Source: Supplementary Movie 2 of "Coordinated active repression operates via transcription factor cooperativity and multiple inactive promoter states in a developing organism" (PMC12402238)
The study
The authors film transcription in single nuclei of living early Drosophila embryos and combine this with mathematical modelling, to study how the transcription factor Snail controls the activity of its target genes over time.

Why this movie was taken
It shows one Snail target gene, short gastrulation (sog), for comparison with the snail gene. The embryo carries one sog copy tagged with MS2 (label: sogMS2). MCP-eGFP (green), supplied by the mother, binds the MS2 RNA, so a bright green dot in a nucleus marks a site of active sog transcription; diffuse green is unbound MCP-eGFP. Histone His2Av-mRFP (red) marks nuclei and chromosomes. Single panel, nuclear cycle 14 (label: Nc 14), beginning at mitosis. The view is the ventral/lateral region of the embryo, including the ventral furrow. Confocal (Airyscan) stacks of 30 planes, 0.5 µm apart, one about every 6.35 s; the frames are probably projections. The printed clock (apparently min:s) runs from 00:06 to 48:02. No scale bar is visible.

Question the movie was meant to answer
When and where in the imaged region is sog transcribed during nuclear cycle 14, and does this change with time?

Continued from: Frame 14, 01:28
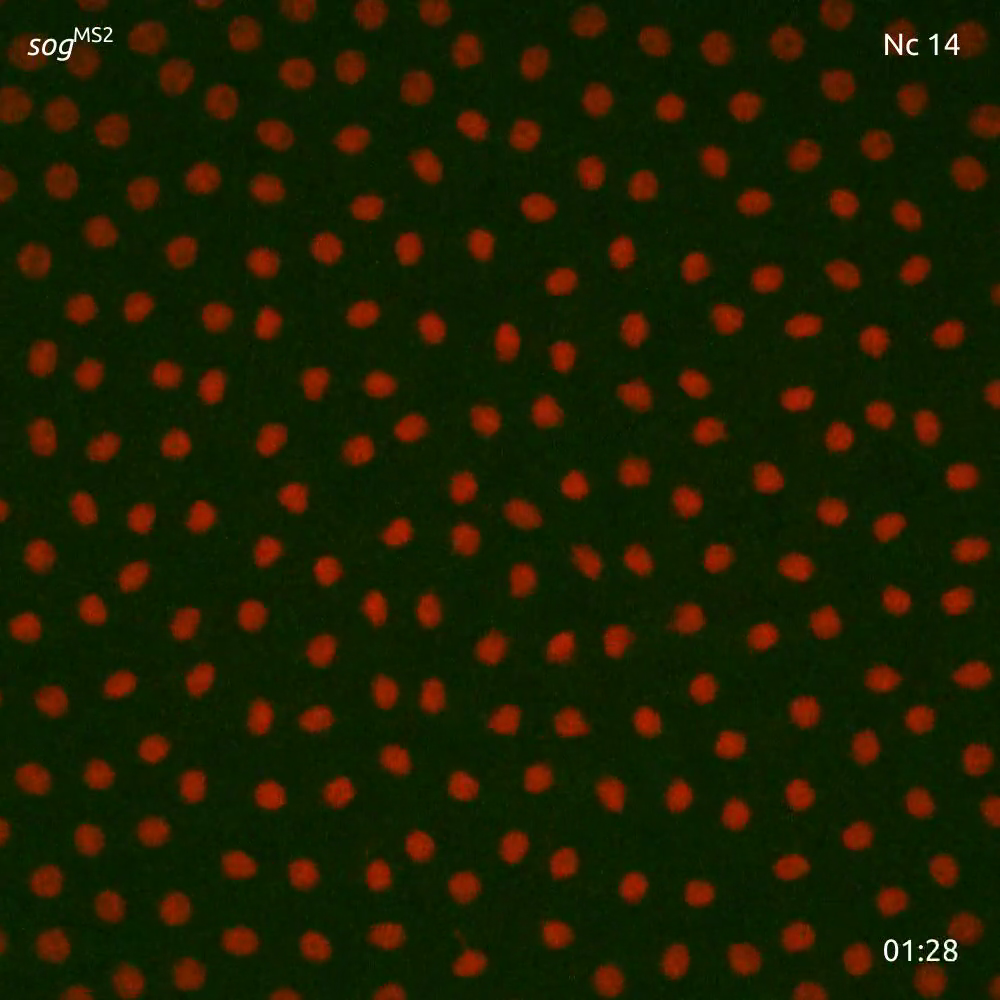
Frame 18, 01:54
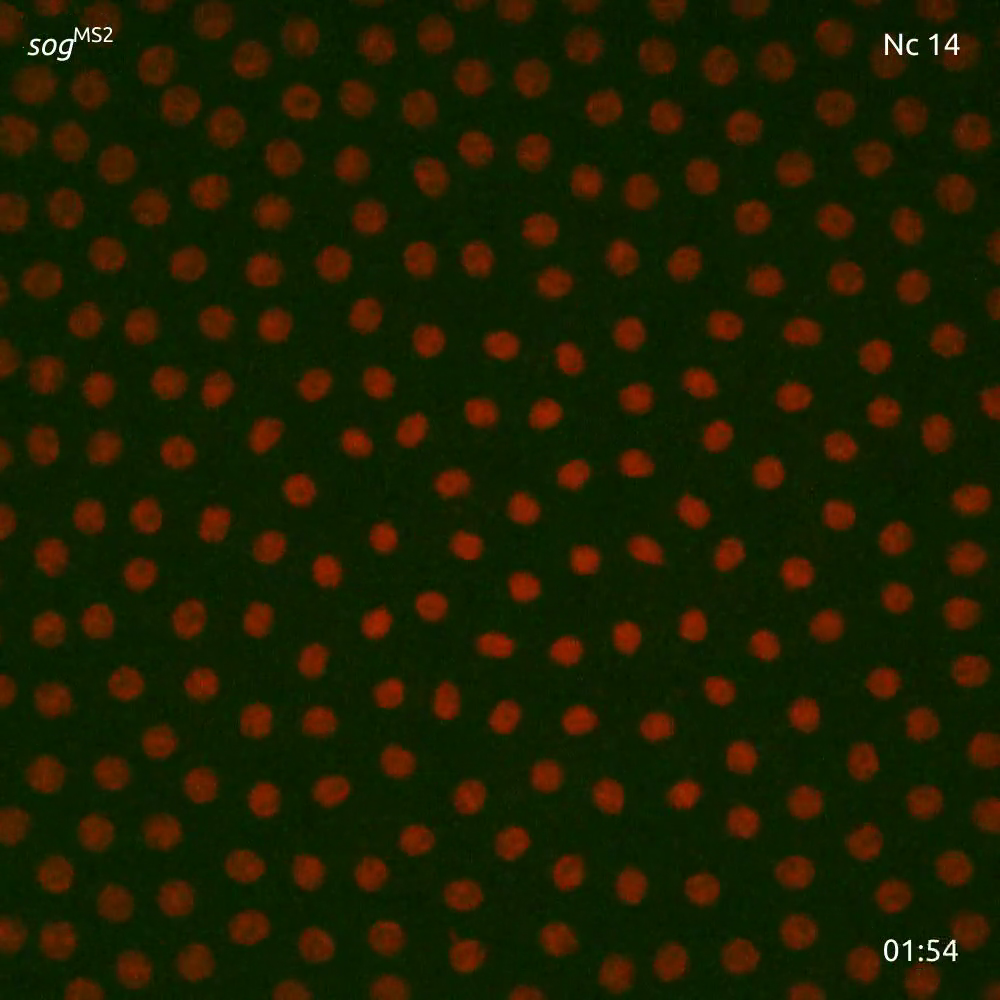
The layer has stopped spreading and is recoiling. Nuclei on the most advanced flank, which had been pushed outward, move back toward the late-dividing centre by about two-thirds of a nuclear width, gradually speeding up. One lateral side follows more weakly, while the centre and opposite flank stay nearly still, so the layer is compressing rather than shifting as a whole. Similar out-and-back movements follow mitotic waves in other work. Spindle disassembly probably removes the push, letting the strained actin-rich cortex pull back; spindle pushing alone would not explain the return.

Decondensation is spreading inward behind the division wave: nuclei several rows farther in have become rounder, larger and dimmer in His2Av-mRFP, many with paler middles, while central nuclei remain compact and a few still have pointed ends. The daughter with the chromatin scrap has drawn it closer, as a short protrusion, which favours a lagging arm over a lost fragment.

No convincing sog MS2 dot is visible, so chromatin opening here precedes detectable sog transcription.

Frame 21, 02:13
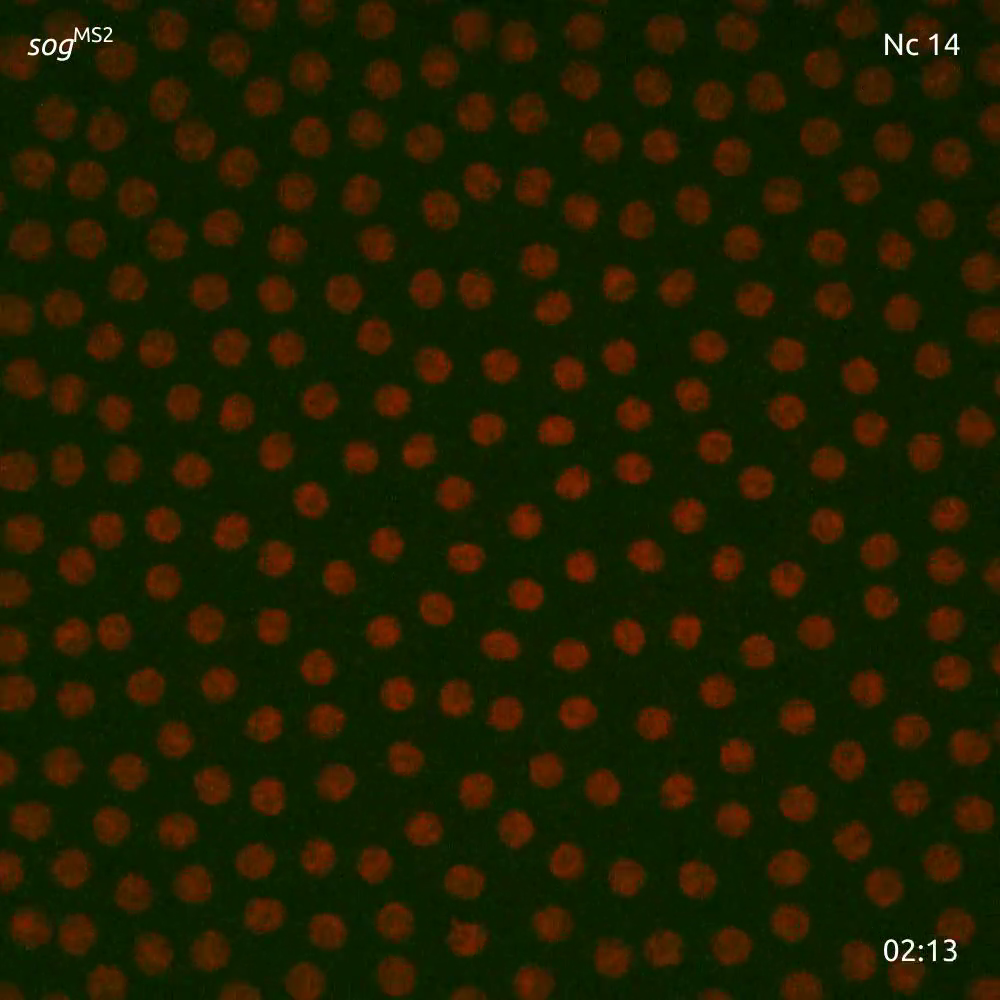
The recoil has become a general contraction toward the late-dividing centre. Over 19 s, nuclei on the most advanced flank return by about one nuclear width, those on both lateral sides by roughly two-thirds, and those on the opposite flank, nearly still before, by up to half. The centre barely moves, and some neighbouring nuclei on the advanced flank draw closer together. This order follows the division wave, supporting the idea that each region is pulled back as its spindles disassemble, though actin and spindles are unlabelled and a cortical flow remains possible.

The late-dividing nuclei are now catching up in their return to interphase. His2Av-mRFP shows compact or pointed central nuclei becoming rounder, larger and dimmer, probably through nuclear import and chromatin decondensation. The daughter with the trailing arm keeps only a small bump, further favouring an attached arm being reeled in.

No convincing sog MS2 dot is visible, even in the most swollen nuclei, so nascent sog RNA remains undetectable.

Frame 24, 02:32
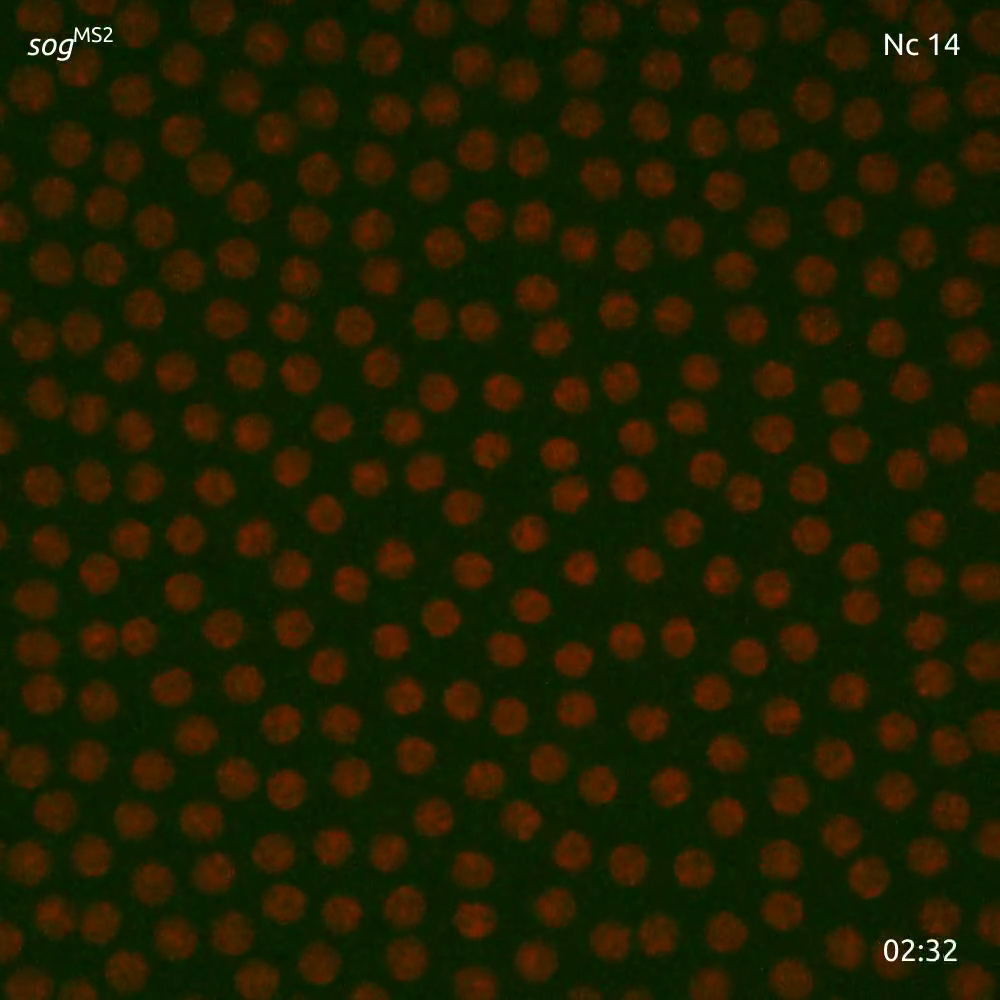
The nuclear layer keeps contracting without visibly slowing. Over 19 s, nuclei on the most advanced flank return by about one nuclear width, those on the lateral sides by half to two-thirds, and those on the opposite flank by about a third to a half. The late-dividing centre shifts slightly away from the advanced flank, so the pull is unequal. An elastic recoil would normally slow as strain is released, so the steady speed may point to active actomyosin contraction or cytoplasmic flow as well, neither of them labelled.

The late-dividing nuclei continue into interphase: His2Av-mRFP shows them rounder, larger and dimmer, though still brighter than outer nuclei. The daughter with the trailing arm has lost most of its bump, consistent with reincorporation, but stays brighter than its neighbours, perhaps because its chromatin is decondensing late.

No convincing sog MS2 dot is visible. Polymerases may already have begun transcribing, since a dot requires enough RNA carrying MS2 loops to accumulate, so this silence cannot yet be attributed to Snail.

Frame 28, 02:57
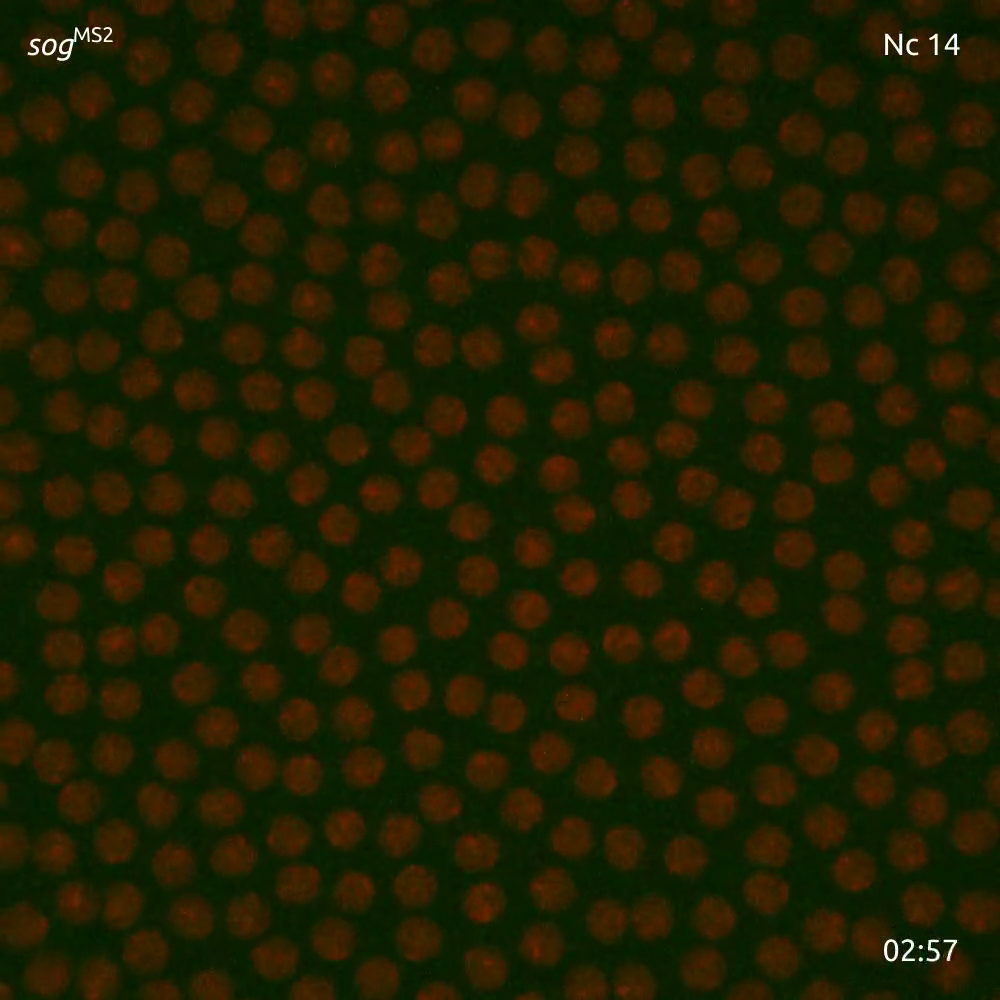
The nuclear layer is still drawing in toward the late-dividing centre, but the pull is weakening. Over 25 s, nuclei on the most advanced flank return by about four-fifths of a nuclear width, against about one width in the previous 19 s, and their steps shorten toward the end. The lateral sides and opposite flank move by roughly half a width. This slowing is what a strained cortex running out of stored tension would do, so my argument for active contraction from steady speed is weaker, though actomyosin or flow could also be tapering off.

Decondensation has nearly levelled the difference left by the mitotic wave: the central nuclei are larger and dimmer in His2Av-mRFP, now close to the outer ones. The daughter that had the trailing arm is round but keeps a brighter patch, perhaps chromatin still unpacking.

No persistent sog MS2 dot is visible. With nuclei across the field now decondensing, mitotic compaction is becoming a poorer explanation for the silence; Zelda and Dorsal rebinding, initiation and elongation probably still need time.

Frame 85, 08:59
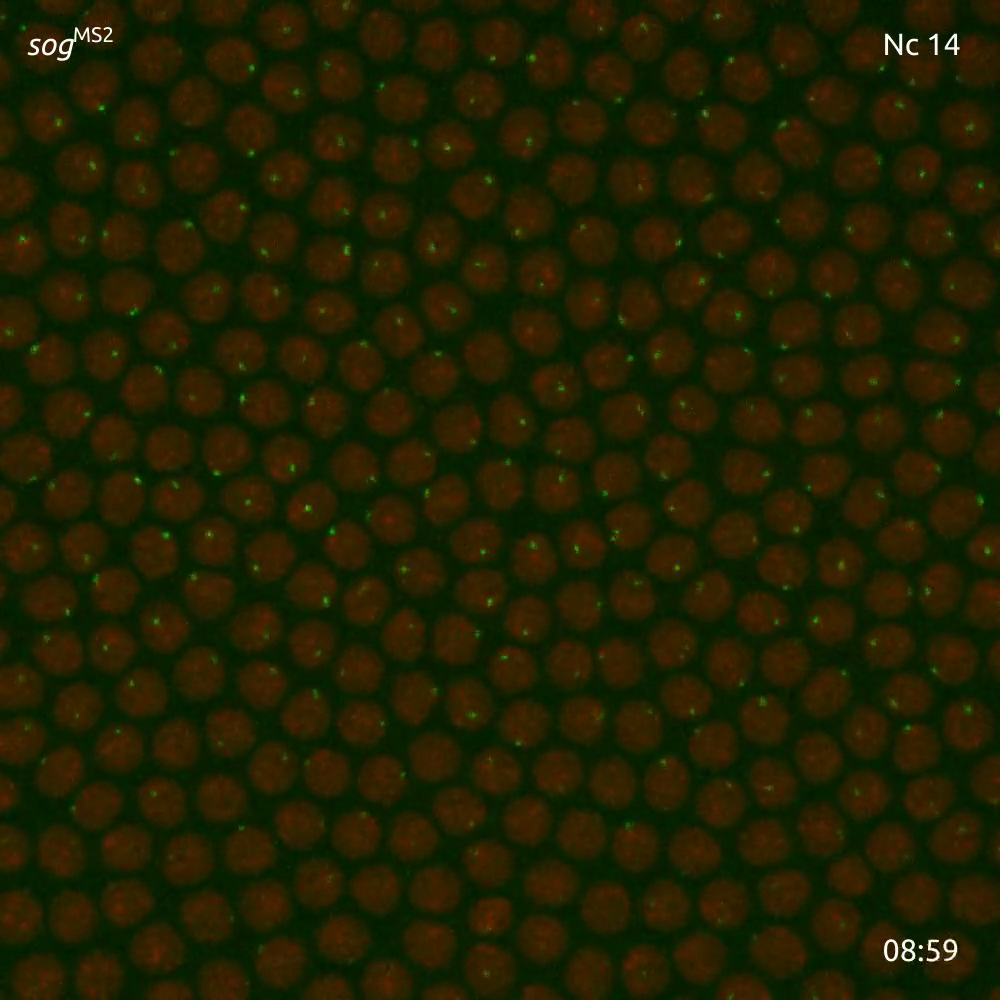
The nuclei have switched on sog. The first scattered MS2 dots appear around 05:00, about four and a half minutes after the last anaphase began. By 06:01 roughly a third of nuclei carry one and by 07:56 about three quarters. The earlier silence was therefore mainly a restart delay: in other work transcription resumes about 3 min after mitosis in these cycles (PMC12754778), and Zelda and Dorsal probably had to rebind and polymerases accumulate enough tagged RNA.

Activation is not uniform. On one flank sog starts at about the same time but stays weak: at 08:59 only about three in ten nuclei in its outermost rows and about half in the next row carry a dot, usually a faint one, against nine in ten across most of the field. Its nuclei are just as decondensed, and the mitotic lag of roughly 40 s looks too short to explain this. Presumptive mesoderm, where Snail is already curbing sog, is possible; so is the dorsal limit of sog, where Dorsal is low.

Some dots look like close pairs, perhaps replicated sister copies. Meanwhile the contraction of the layer ended by about 03:40, and nuclei have widened by about an eighth, nearly 30% in cross-sectional area, into an ordered interphase layer.

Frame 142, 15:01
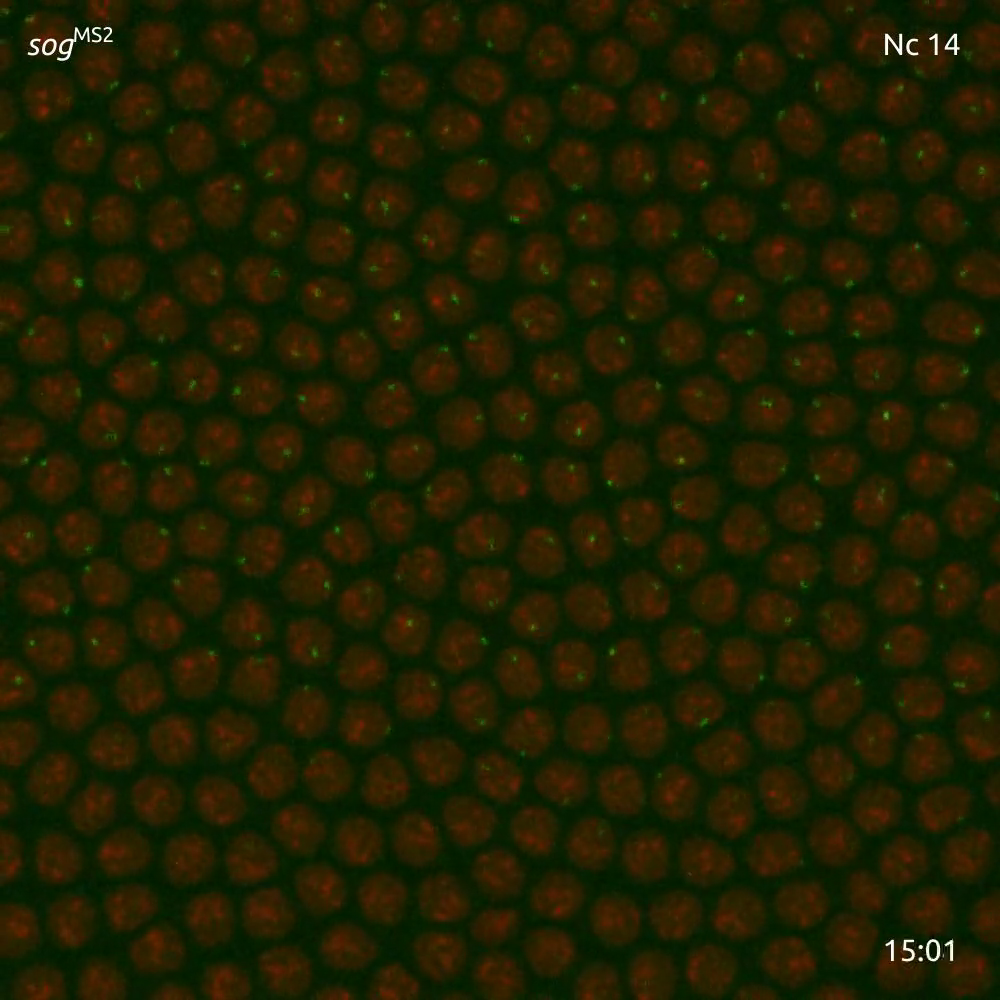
The nuclei along the quiet flank are shutting sog off instead of joining in, while the rest of the field keeps transcribing. The outermost rows there, where about three to five nuclei in ten carried a dot at 08:59, hold almost none by 15:01. The nuclei bordering them, many of which fired clearly, then lose their dots in turn, so the silent zone has widened by about two rows.

This makes late onset unlikely: most of these nuclei fired briefly and then stopped, outermost first, as expected if Snail protein accumulates and represses sog after a permissive start. That flank is therefore probably mesoderm, although sog's dorsal limit sharpening could look similar until a furrow identifies the ventral side.

In the active domain, many sites are now dimmer or split into close pairs, consistent with sister copies firing separately at a lower or fluctuating rate. His2Av-mRFP has become coarser, with brighter foci in silent and active nuclei alike. This is probably heterochromatin assembling, so general chromatin compaction does not explain the local shutdown.

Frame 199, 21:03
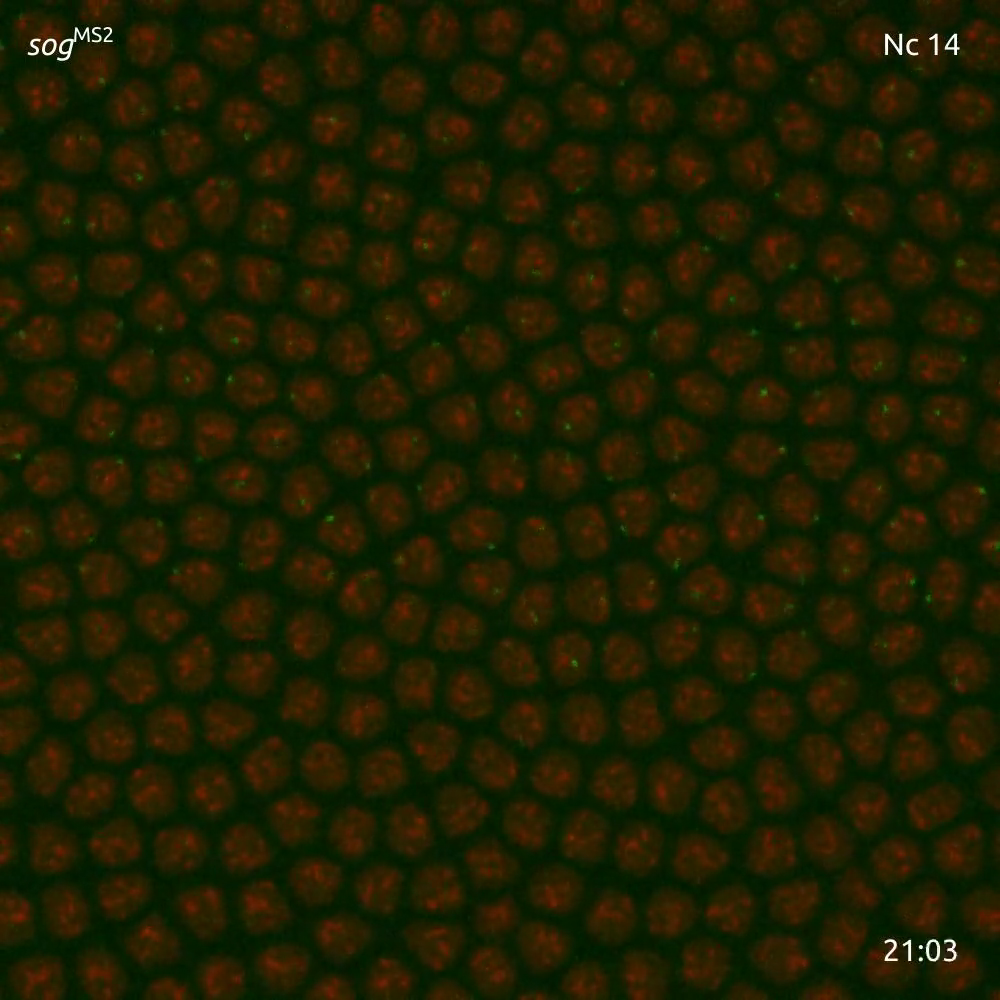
The nuclei are now cutting sog transcription on both sides of the active domain. Lit nuclei fall from about two thirds to just under half of those in view, and most survivors look dimmer, leaving activity mainly in a broad central band. The two sides shut down differently.

Beside the quiet flank, silence keeps advancing as a front, by about two more rows. It now takes in nuclei that nearly all fired strongly at 15:01 or before, and the change from mostly lit to almost all dark spans only two or three rows. Firing first and then being silenced row by row behind a fairly sharp edge is what accumulating Snail should do across the mesoderm, so this favours that flank as ventral.

On the opposite flank the outermost nuclei have lost almost all their dots and the next rows are thinning and dimming together, a graded decline that better suits weakening activation toward sog's dorsal side, where Dorsal is low. This is only a reading of the pattern; the furrow should decide. A tissue-wide fall in initiation, photobleaching or sites shifting in depth could add to the dimming, but should not by themselves spare the middle.

The nuclei become more angular and their His2Av-mRFP more strongly patterned, probably reflecting maturing chromatin and cytoskeletal forces during cellularization. These changes occur in active and silent nuclei alike.

